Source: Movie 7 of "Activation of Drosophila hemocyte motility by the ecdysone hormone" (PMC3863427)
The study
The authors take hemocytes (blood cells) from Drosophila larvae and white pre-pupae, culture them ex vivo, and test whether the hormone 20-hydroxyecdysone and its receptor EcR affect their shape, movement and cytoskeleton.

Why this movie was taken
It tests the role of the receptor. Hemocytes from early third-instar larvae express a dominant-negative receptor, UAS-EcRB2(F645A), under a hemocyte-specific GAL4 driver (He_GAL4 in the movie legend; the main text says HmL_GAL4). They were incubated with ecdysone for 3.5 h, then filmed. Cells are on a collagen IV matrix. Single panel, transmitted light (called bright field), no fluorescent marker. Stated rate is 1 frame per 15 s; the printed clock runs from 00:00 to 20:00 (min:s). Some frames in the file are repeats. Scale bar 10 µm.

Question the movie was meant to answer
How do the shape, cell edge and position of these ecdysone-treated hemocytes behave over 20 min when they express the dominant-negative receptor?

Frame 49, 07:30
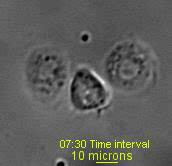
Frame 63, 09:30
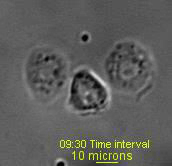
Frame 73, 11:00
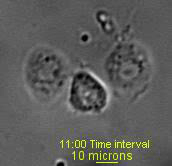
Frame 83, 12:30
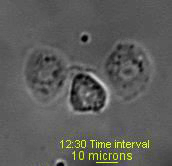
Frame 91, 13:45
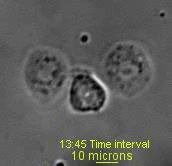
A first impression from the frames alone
Protrusive activity seems to circle the rounded cell in order, nearly twice, with about 9–10 min per lap. Seen: after the apical cap (about 04:45–05:45), new membrane activity appears at the lower end of the flank (about 06:00–07:00), the lower flank/base corner (07:00–08:30), the base and the corner nearest the touching neighbour (09:15–10:15), then the apex again (10:45–14:15). The order then repeats: flank spur (from about 15:00), knob below it (16:30–18:45), and basal corner changes (19:30–20:00). Matching sites recur after roughly 9–10 min. Internal granules keep their places, so the activity circulates and the cell does not rotate. Inference: this may be a circulating excitable wave of actin assembly or Rac activity, which would explain why each front is short-lived and no migration follows. The notes describe switching between a few active sites, not an ordered circuit. Caveats: there are fewer than two laps, the side touching the neighbour is skipped, activity stays at the apex for the first 5 min, and a smooth cap re-forms out of order at about 17:00–18:15. Lateral edge waves are known in other spreading cells, but a repeated circuit in ecdysone-treated larval hemocytes is not in the background.

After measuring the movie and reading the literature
Ruffling seems to circle two stationary blood cells
In one movie, edge activity moves clockwise, about one and a half times in 20 minutes, around the rim of two of the three stationary fly blood cells, although in the central cell the direction rests on a flank shared with its neighbour.

What speaks against the claim comes first. The clockwise direction in the central cell depends on its right flank, which faces a neighbour: with that flank masked, only 11 of 19 steps go forward and the direction is lost. That mask also deletes activity that looks like the cell's own, so it weakens the test, but ownership of the spur at 15-18 min cannot be settled. My first statistic, shifting sectors in time, showed periodic order rather than direction. Winding under shuffled minute order was not significant (p 0.17-0.18).

What remains is still worth noting. After removing repeated frames and registering the cell, edge activity plotted by angle and time falls on clockwise diagonals. Activity sits at the apex for about five minutes, moves to the right corner near 6 min, the lower right at 7-8 and the base at 9, is next seen at the apex near 11-12, then goes to the right corner from 15 and the lower right by 18-20. Frames agree. Eighteen of 19 one-minute steps are clockwise, 1.4 laps at about 11.5 min per lap. Reordering the movie in blocks of 1-4 min rarely gives so one-sided a rotation (p up to 0.015), and a synthetic rotating edge passes the same test.

The right spread neighbour, which the first reader did not mention, behaves similarly on its free outer edge: 15 of 17 steps clockwise, about 13.4 min per lap, block-shuffle p up to 0.036 with the facing side and debris masked. The left cell shows nothing. So the count is two of three cells in one movie.

A sideways-travelling ruffle, modified by contacts, is the best explanation (about 55%). Actin, Rac and excitability are untested, and so is the receptor. In other movies the weaker score was raised in 5 of 13 cells, including the control cell (1 of 1) and untreated cells (3 of 5), with mixed directions; no circuit was established there, and nothing points to the dominant-negative receptor.

The source figures for this genotype, Fig. 3, Fig. 4B and Fig. S2A, report symmetric cells and tracks near the origin, not the order of protrusion. Edge-travelling protrusion waves are known, nearest in PMC3305346 and, for ruffles around microglia, PMC6705860. What is left as new is a measured but short case in larval hemocytes. Longer movies of isolated cells with an actin marker, with and without the receptor block, are needed.

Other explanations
(1) Chance order of about eight events at a few preferred sites: against, block-shuffle direction p up to 0.015 central, 0.036 right; for, minute-order winding p 0.17-0.18 and ratio p 0.04-0.20, dwelling; about 25%. (2) Mixed ownership: the right-flank activity, especially the 15-18 min spur in the gap, may belong to the right cell; for, direction lost when masked; against, the 6-min blob sits on the central cell's own halo and the 7-10 min passage from lower right to base is on a free edge; about 10%. (3) Contacts shielding some sides, so that activity is forced to the free ones: explains skipping and dwelling, not one-way order on the right cell's free outer edge; about 8% as main cause. (4) Drift, focus, repeats, debris: repeats removed, drift 1-2 px, masked debris leaves the right cell's result; about 2%. (5) Whole-cell rotation: contradicted by fixed granules.

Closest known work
Nearest opened: PMC3305346 (passages), Dictyostelium edge waves; says waves travelling along the cell edge are a distinct protrusion state and cites Dobereiner et al. that wave-like protrusion is common in slow-moving cells, especially while spreading. Same kind of behaviour; different cell, no circuit in blood cells in the passages read. PMC6705860 (passages), microglia: ruffles travel around the cell periphery; macrophage-like, but migrating, ruffle period about 6 s. PMC6432713 (passages), Ras/PIP3 waves along the Dictyostelium periphery in drugged cells; marker imaged, none here. PMC7380942 (abstract only): Rac/Rho waves in migrating cells. PMC3863427 (opened, source): no such description found. Left as new: a measured clockwise order with 11-13 min laps in two larval hemocytes of one movie. Searches match titles and abstracts only, so absence is weak evidence.

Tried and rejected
Sector-shift p values as proof of direction: withdrawn. First reader's 9-10 min lap and 'nearly twice': replaced by 11.5 min and 1.4 laps. Independence of the central cell from its right neighbour: not upheld. Whole-cell rotation, drift and repeats. Specificity to dominant-negative EcR: unsupported, with biases also in control and untreated cells. A closer look at one untreated cell showed ruffles along its lower and right edge, no clear circuit.

